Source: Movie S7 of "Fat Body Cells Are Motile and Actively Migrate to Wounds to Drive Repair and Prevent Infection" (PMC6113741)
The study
The authors use a laser to make small wounds in the epithelium of the ventral thorax of living Drosophila pupae (16-18 h after puparium formation), and film how fat body cells, the fly equivalent of vertebrate adipocytes, behave afterwards.

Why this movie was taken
To view hemocytes (fly macrophages) and fat body cells together in the same wounded pupa. srp-Gal4 and c564-Gal4 drive UAS-GFP and UAS-Red-Stinger in both cell types, so both have green cytoplasm and red nuclei. They are told apart by size: hemocytes are small, fat body cells are much larger. The epithelium carries no marker of its own here, and the wound is not marked in the first and last frames. Single panel, spinning disc microscope, 40x oil objective; probably a maximum intensity projection of a Z stack, as for most movies in the paper. The clock (hours:minutes:seconds) runs from 00:00:00 to 04:46:00 over 287 frames, about 1 min per frame. Scale bar 20 µm.

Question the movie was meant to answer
How do hemocytes and fat body cells each behave around a wound over time, and do the two cell types affect one another?

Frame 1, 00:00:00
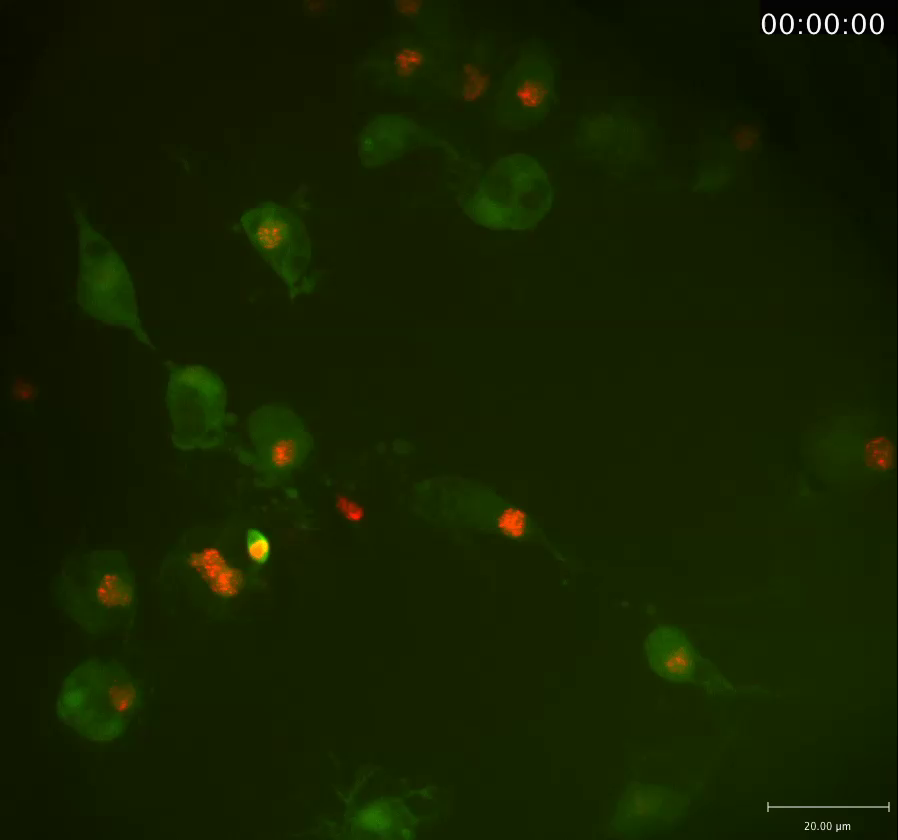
Beneath the single-layered thoracic epithelium, hemolymph bathes two mobile cell populations: hemocytes, the macrophages that engulf debris and microbes, and fat body cells, large lipid-storing cells that also make antimicrobial peptides. In other wound studies, damaged epithelium releases cues such as hydrogen peroxide that draw hemocytes in within minutes. Pupal fat body cells are freed from their larval sheets, so they could also reach a wound. With both types labelled, the experiment can ask who arrives first, who holds the wound, and whether one displaces the other.

At clock zero hemocytes dominate. Nearly all labelled cells are only about 10-15 µm across, and no cell of clear fat body size is in view. The hemocytes are in mixed states: some are rounded, others spindle-shaped with trailing tails, and one at the lower edge extends branched protrusions, as migrating macrophages do. Dark vacuoles in several are probably phagosomes from earlier meals. A very small, bright cell with a compact nucleus, and a nucleus lacking visible GFP nearby, may be dying cells or debris, though one frame cannot settle it.

Hemocytes are scattered around a sparsely occupied centre with no tight cluster, so recruitment is either not under way or only beginning. The wound's position cannot be read from this frame.

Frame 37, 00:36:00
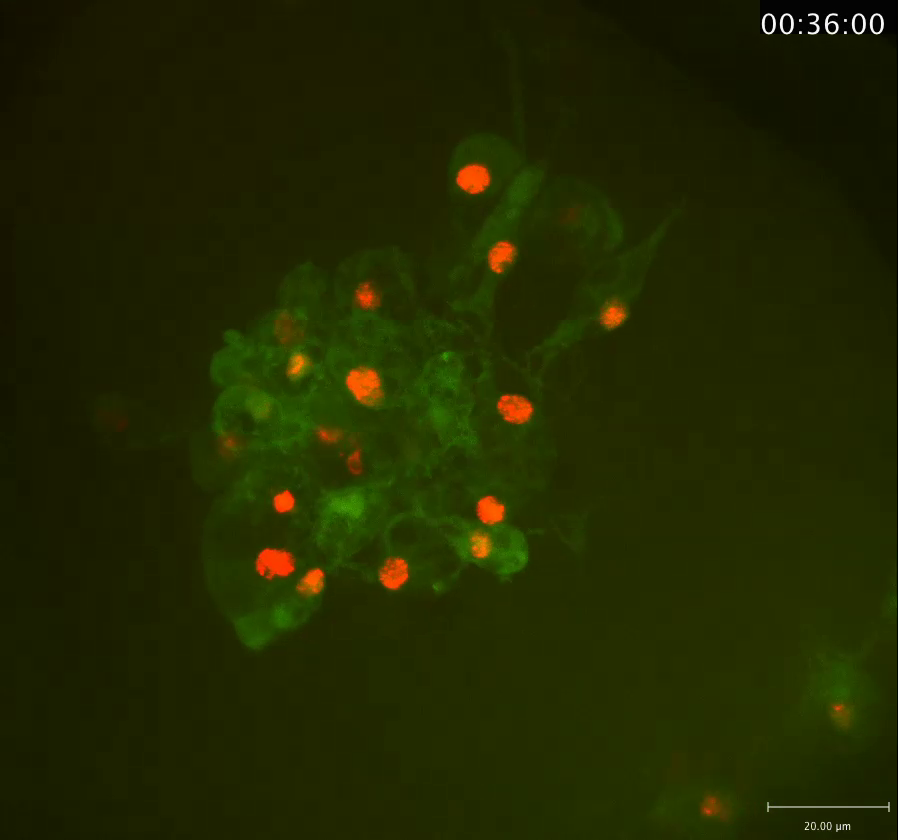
The hemocytes have mounted a coordinated chemotactic response, and their convergence shows that the sparse centre noted earlier is probably the wound. By 6 minutes those around it push branched protrusions inward, by about 12-18 minutes they form a loose ring, and by 30-36 minutes they pack into a cluster roughly 55 µm across. Those starting farther out crawled inward from several sides at about 1-2 µm/min, while those already close shifted only about 0.2-0.6 µm/min. This fits an attractant spreading from one site, sensed as a gradient and converted into actin-rich protrusion at the front. Latecomers still have branched fronts facing the cluster and tails trailing outward.

The tiny bright cell lost its GFP within 3 minutes but kept its compact nucleus, as expected if its membrane ruptured; the GFP-poor nucleus beside it became irregular and dim. Both now lie within the cluster, probably targets for phagocytosis, although engulfment is not resolved.

No clear fat body cell has arrived, so hemocytes hold the site first.

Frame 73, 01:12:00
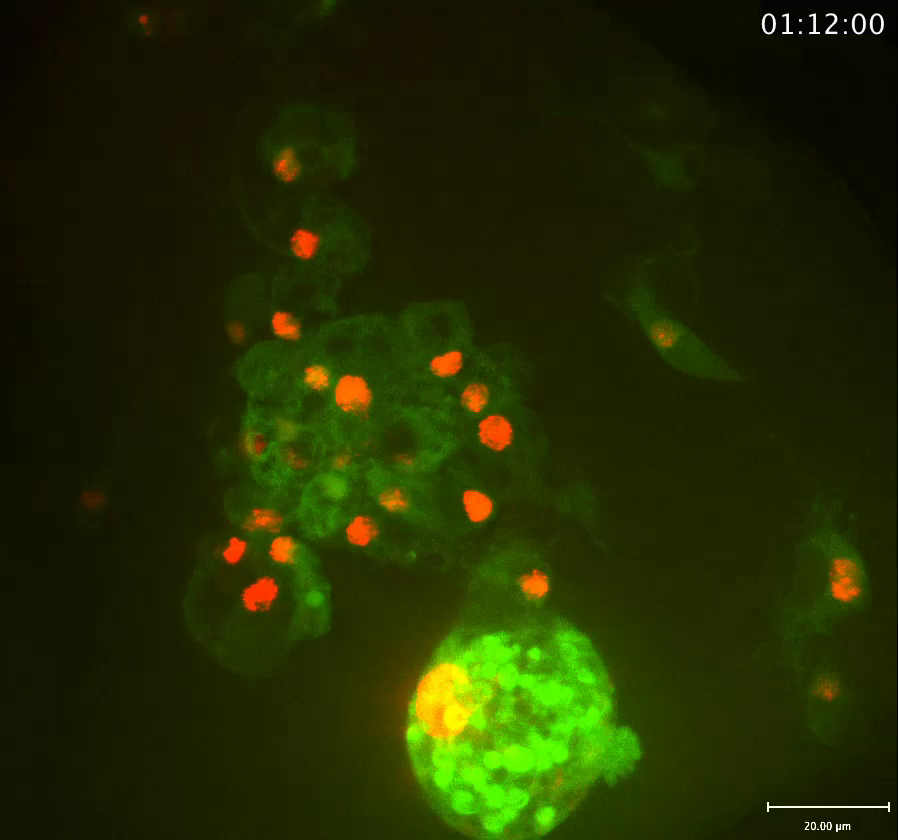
A fat body cell has now reached the wound vicinity, with hemocytes already in place. It first appears as a blurred glow at about 56 minutes, so it probably rose from deeper hemolymph. By 66 minutes it is unmistakable: about 33 µm across, with a nucleus near 10 µm and a cytoplasm packed with granules. It then travels roughly 20 µm in 6 minutes, twice the crawling speed of the hemocytes and close to the 3.5 µm/min reported for fat body cells swimming in the ventral thorax (PMC12148041). Its path is mostly sideways, only about 10 µm nearer the cluster, so directed migration is not yet proven. It shows no branched lamella, only a knobbly bulge at its rear, which would suit swimming by cortical contraction, although drift with hemolymph flow remains possible.

Hemocyte recruitment continues: several latecomers have joined the compact cluster, while others line up along one edge. The cluster's spiky fringe is largely withdrawn and its margin becomes smoother, as if the cells were switching from searching to spreading over one another. The hemocyte touching the fat body cell was already crawling inward before contact and kept its pace, and nothing has been displaced. The fragmented nuclei inside the cluster have faded, consistent with phagocytic digestion.

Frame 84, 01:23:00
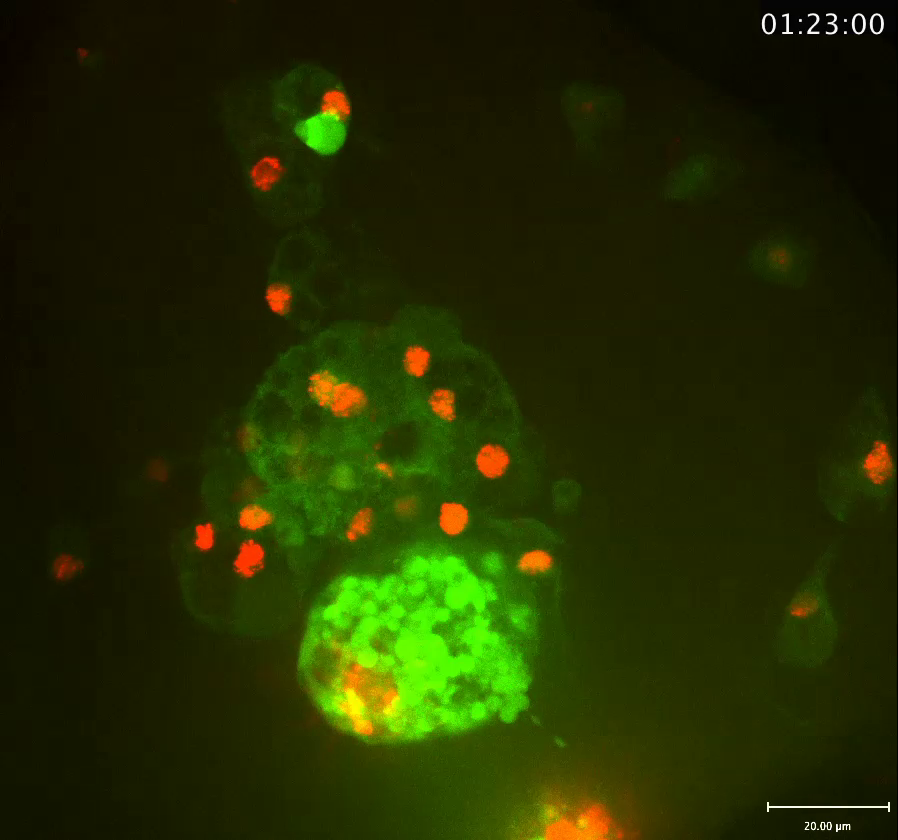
The fat body cell now heads almost straight for the wound cluster, which strengthens the case for directed migration over passive drift. It travels about 20 µm in 11 minutes, nearly all of it toward the cluster, slowing as it meets the hemocyte margin. Its front shows a smooth, granule-poor rim at times, while the rear bulge shrinks and leaves small trailing fragments. This polarity would fit contraction-driven swimming, though cortical flow is not resolved. The nucleus shifts from the flank to the rear, through rotation or internal displacement.

Before being pressed, the core hemocytes have merged their outlines into a smooth-edged, vacuole-filled disc about 45 µm across, with several nuclei in it. Their lamellae probably overlap tightly; fusion cannot be judged from cytoplasmic GFP. The hemocyte between disc and fat body cell flattens, perhaps through compression or active spreading, but the cluster holds. Traffic is now mixed: on the far side, two cells in the chain move outward, and a spindle-shaped cell rounds up and leaves, so fat body contact did not push them. Another hemocyte approaches carrying a bright GFP-rich body, possibly engulfed fat body debris. A second, blurred large cell, probably fat body, is entering behind the first.

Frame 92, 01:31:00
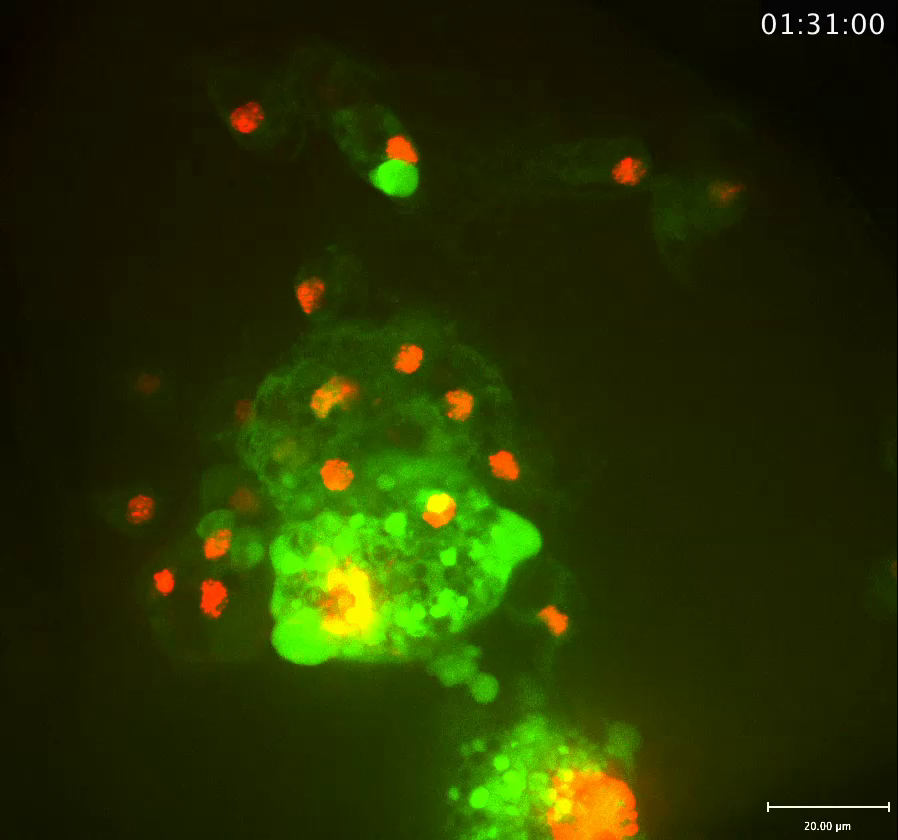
The first fat body cell is now forcing itself into the hemocyte cluster, and hemocytes on its flanks give way. It advances about 13 µm in 8 minutes, so meeting the margin did not stop it. From about 01:28 a smooth, granule-poor zone spreads at its front and overlaps two hemocyte nuclei. Whether it passes above or below them is unresolved in projection. By 01:31 smooth lobes also bulge from both sides. These resemble blebs, which would fit cortical contraction driving cytoplasm outward, with resistance from the cluster perhaps diverting it sideways.

Three hemocytes on one flank and one on the other shift roughly 7-10 µm outward, consistent with being wedged aside, although active crawling is possible. The inner cluster largely holds. Elsewhere one hemocyte crawls in while others leave, so traffic stays mixed.

The second large cell is confirmed as a fat body cell. It extends a smooth lobe toward the first cell's knobbly rear around 01:27-01:28, then stalls as the lobe withdraws, perhaps shedding a fragment.

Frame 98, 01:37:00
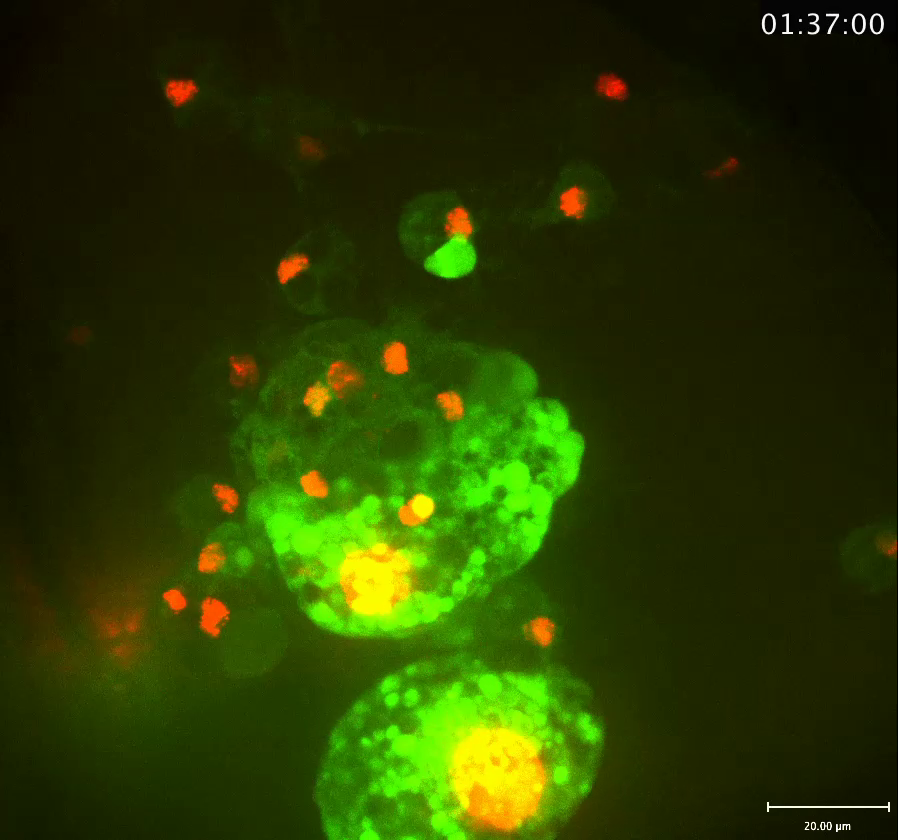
The first fat body cell now bends around the hemocyte cluster, so "forcing into" it, as I put it at 01:31, is only part of the story. It advances along one flank by successive blebs: a smooth lobe swells at 01:31-01:32, others appear farther along from 01:34, and granular cytoplasm fills the space behind each. This fits cortical contraction pressurising cytoplasm through weak cortex. The lobe near its rear retracts, another appears briefly on the opposite flank, and the body becomes a crescent cupping the cluster, while its nucleus shifts only about 6 µm.

The hemocyte ahead of the leading arm moves about 8 µm outward by 01:34, then vanishes under or beside a bleb, probably pushed aside or hidden. Inner hemocytes largely hold, and others still crawl inward at about 2 µm/min, including the one carrying the GFP-rich body, so recruitment persists.

The second fat body cell resumes its approach, covering about 12 µm in 3 minutes, then slows behind the first. A blurred glow on the hemocyte-rich flank may be a third rising from depth.

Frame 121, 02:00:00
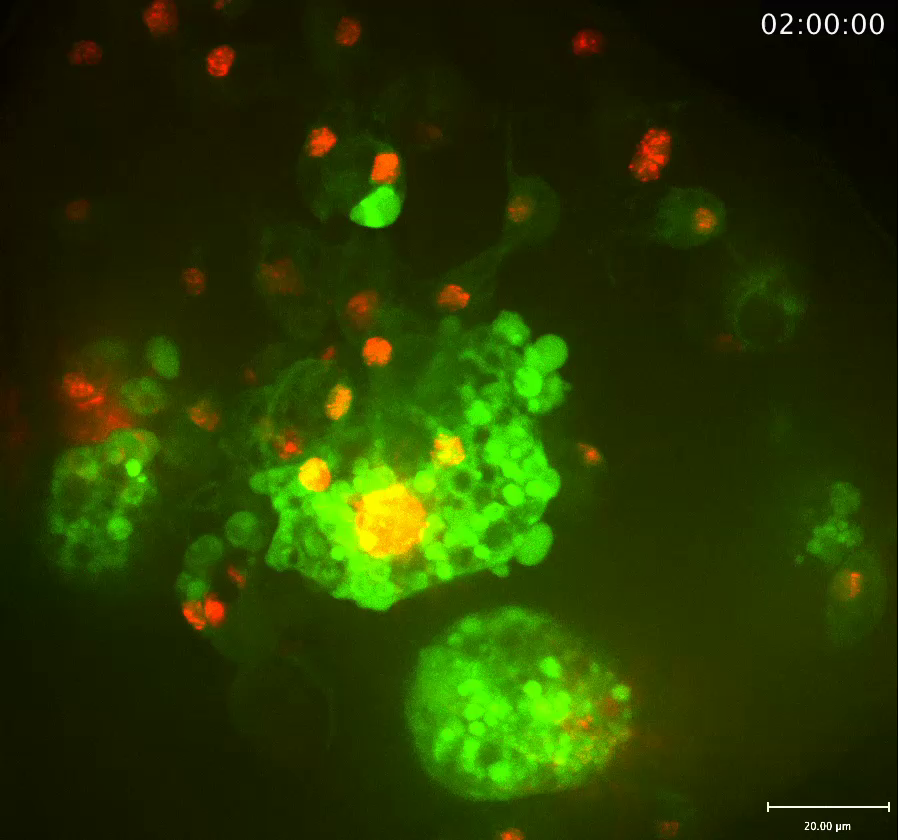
The first fat body cell settles into the wound cluster while the hemocytes stay, so the two types now share the site. Its nucleus shifts about 10 µm inward with some backtracking, its leading arm lengthens along the flank, and blebs swell and retract around it. By 02:00 it is angular, with a concave face cupping the hemocytes. This would fit growing adhesion, which the markers cannot show. One hemocyte moves about 17 µm across the fat body cell's projected area, so contact does not immobilise it. Another crawls in about 25 µm, trailing a tail, so recruitment continues, but the carrier of the GFP-rich body stops advancing: it wanders about 15 µm mostly sideways and ends only about 4 µm farther out.

The other fat body cells have not docked. The second contacts the first's rear, then rounds and separates as its nucleus leaves focus, probably by rolling. The deep glow proves to be a third: sharp at 01:41, nearly lost by 01:56, partly back by 02:00. A fourth, with a large blurred nucleus, surfaces briefly on the opposite side at about 01:50-01:52 and sinks again. Such depth changes suit cells moving freely in hemolymph.

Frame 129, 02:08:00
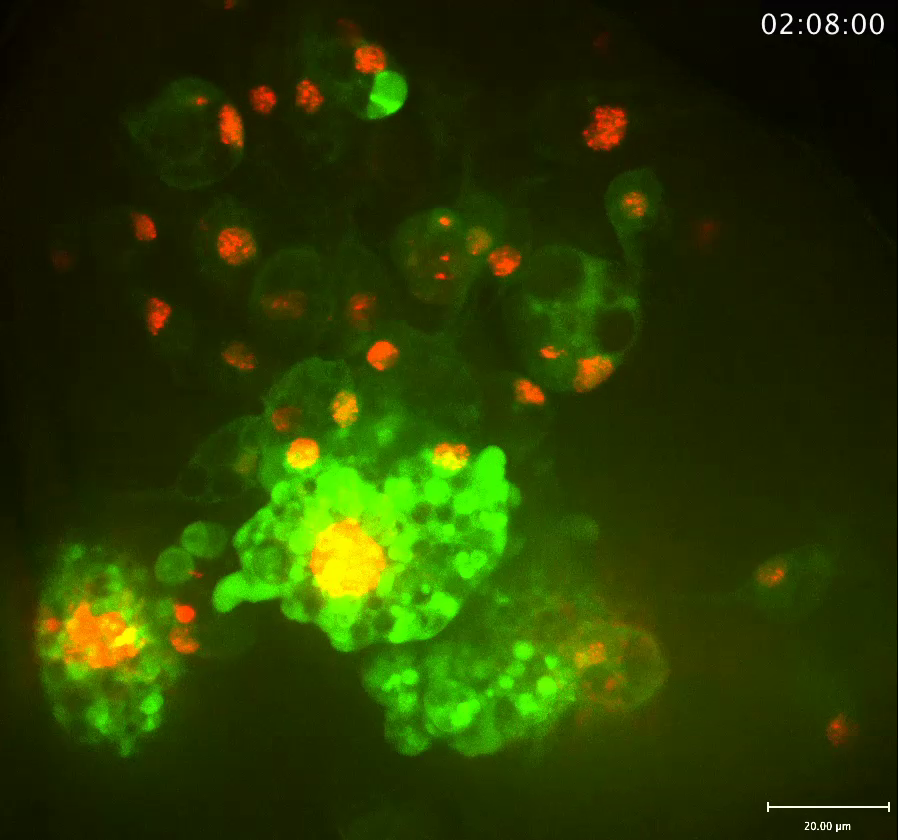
The first fat body cell loses ground, so "settles" at 02:00 was premature. Its flanking arm shortens by about 20 µm, its body rounds up, and its nucleus shifts about 6-9 µm, with a net 5-6 µm retreat from the cluster's centre. Nearby hemocyte nuclei shift only about 1-4 µm, so they stay put as it withdraws. Weak adhesion plus cortical contraction would explain this. Blebs swell and retract on the outer side, and by 02:08 a finger-like lobe points away from the cluster.

The second fat body cell comes back into contact and flattens irregularly against the first. The third rises into focus and travels about 30 µm, rolling as it goes (its nucleus covers about 40 µm), mostly past the cluster rather than into it. It skirts neighbouring hemocytes without dislodging them.

A vacuole-filled hemocyte crawls inward at about 2.5 µm/min with its hemocyte-sized nucleus pressed to the rim and a small nuclear fragment beside it, and another contains several such specks. Both are probably digesting dead cells. The carrier of the GFP-rich body retreats about 19 µm.

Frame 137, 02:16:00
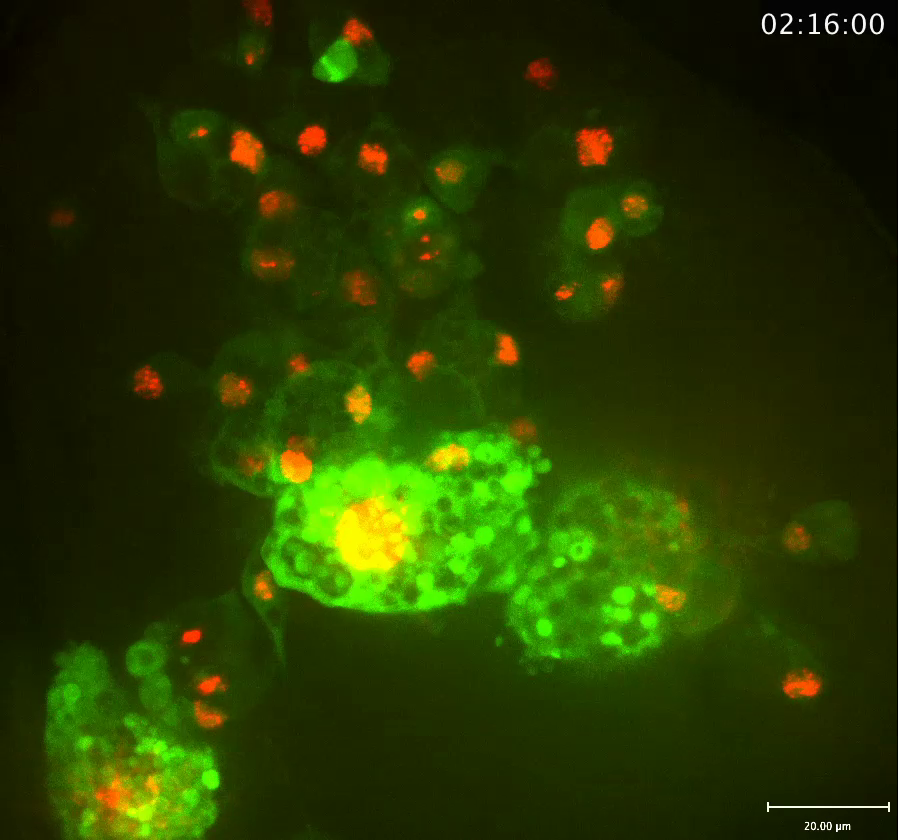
The first fat body cell recovers part of the ground it lost, so its withdrawal was temporary. By 02:11 its outward finger has retracted. From 02:11 to 02:13 a smooth, granule-poor lobe swells along the wound flank, then shrinks as granules occupy that side, leaving the arm about 8 µm longer. Its nucleus moves about 5 µm, partly toward the cluster. Blebs that change sides would fit shifting cortical contraction, with granular cytoplasm following where a bleb is stabilised.

The second fat body cell travels roughly 25 µm around the first, blebbing on several sides, then rounds up in contact with it, shedding small fragments. A hemocyte at its margin moves about 10 µm in two minutes, faster than the crawling seen here, so it was probably pushed or carried. The third instead leaves the cluster, its nucleus moving about 25 µm outward: proximity does not ensure docking.

Core hemocytes mostly shift only a few µm. The vacuole-filled hemocyte comes inward, then reverses.

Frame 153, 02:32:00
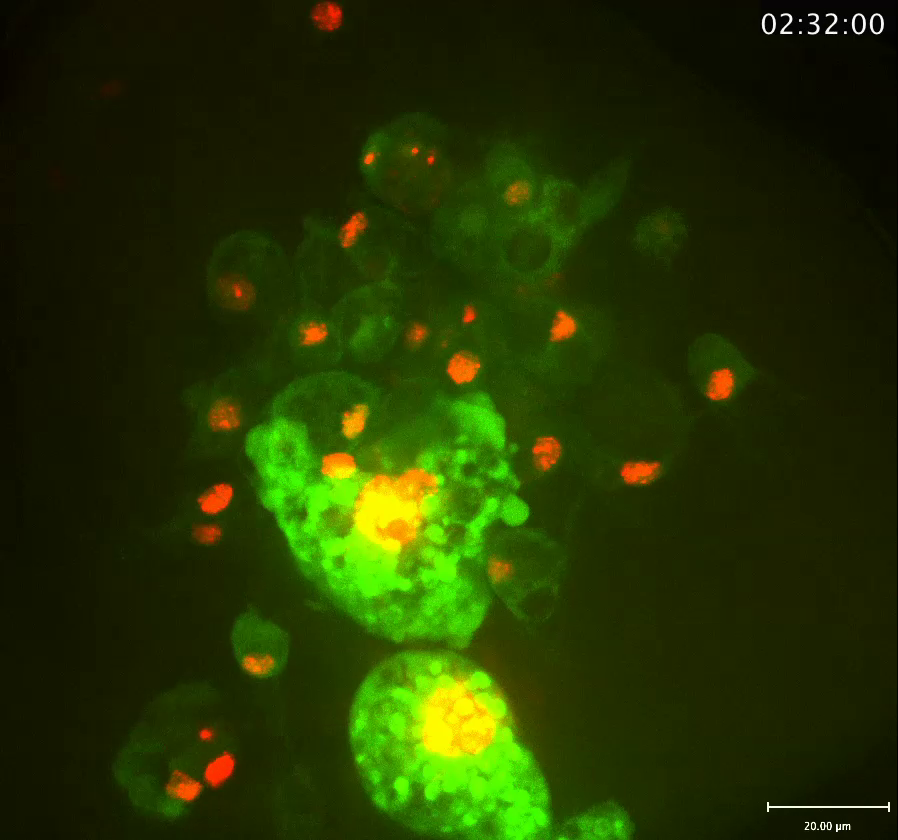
The first fat body cell now embraces the wound's hemocyte core from two sides, while its fat body companions drop away and hemocytes fill in. The second loses contact and sinks from focus by 02:24; the third also disappears. The first stays, its nucleus shifting only about 5 µm inward. Blebs swell on the outer side at 02:21 and 02:29 without carrying it away, and by 02:32 granule-bearing arms reach up both flanks, the newer one extending about 10 µm in the last 3 minutes. Local adhesion may anchor it, but the markers cannot show this.

As the second cell departs, one outer hemocyte runs inward about 40 µm in 11 minutes, roughly 4 µm/min, faster than earlier crawlers. Another, formerly at the second cell's margin, ends against the first cell's flank. Traffic remains mixed: the carrier of the GFP-rich body leaves view.

At 02:29 a fat body cell, new or returning, enters and covers about 20 µm in 3 minutes straight toward the first. Its smooth, rounded front and narrower rear would suit swimming.

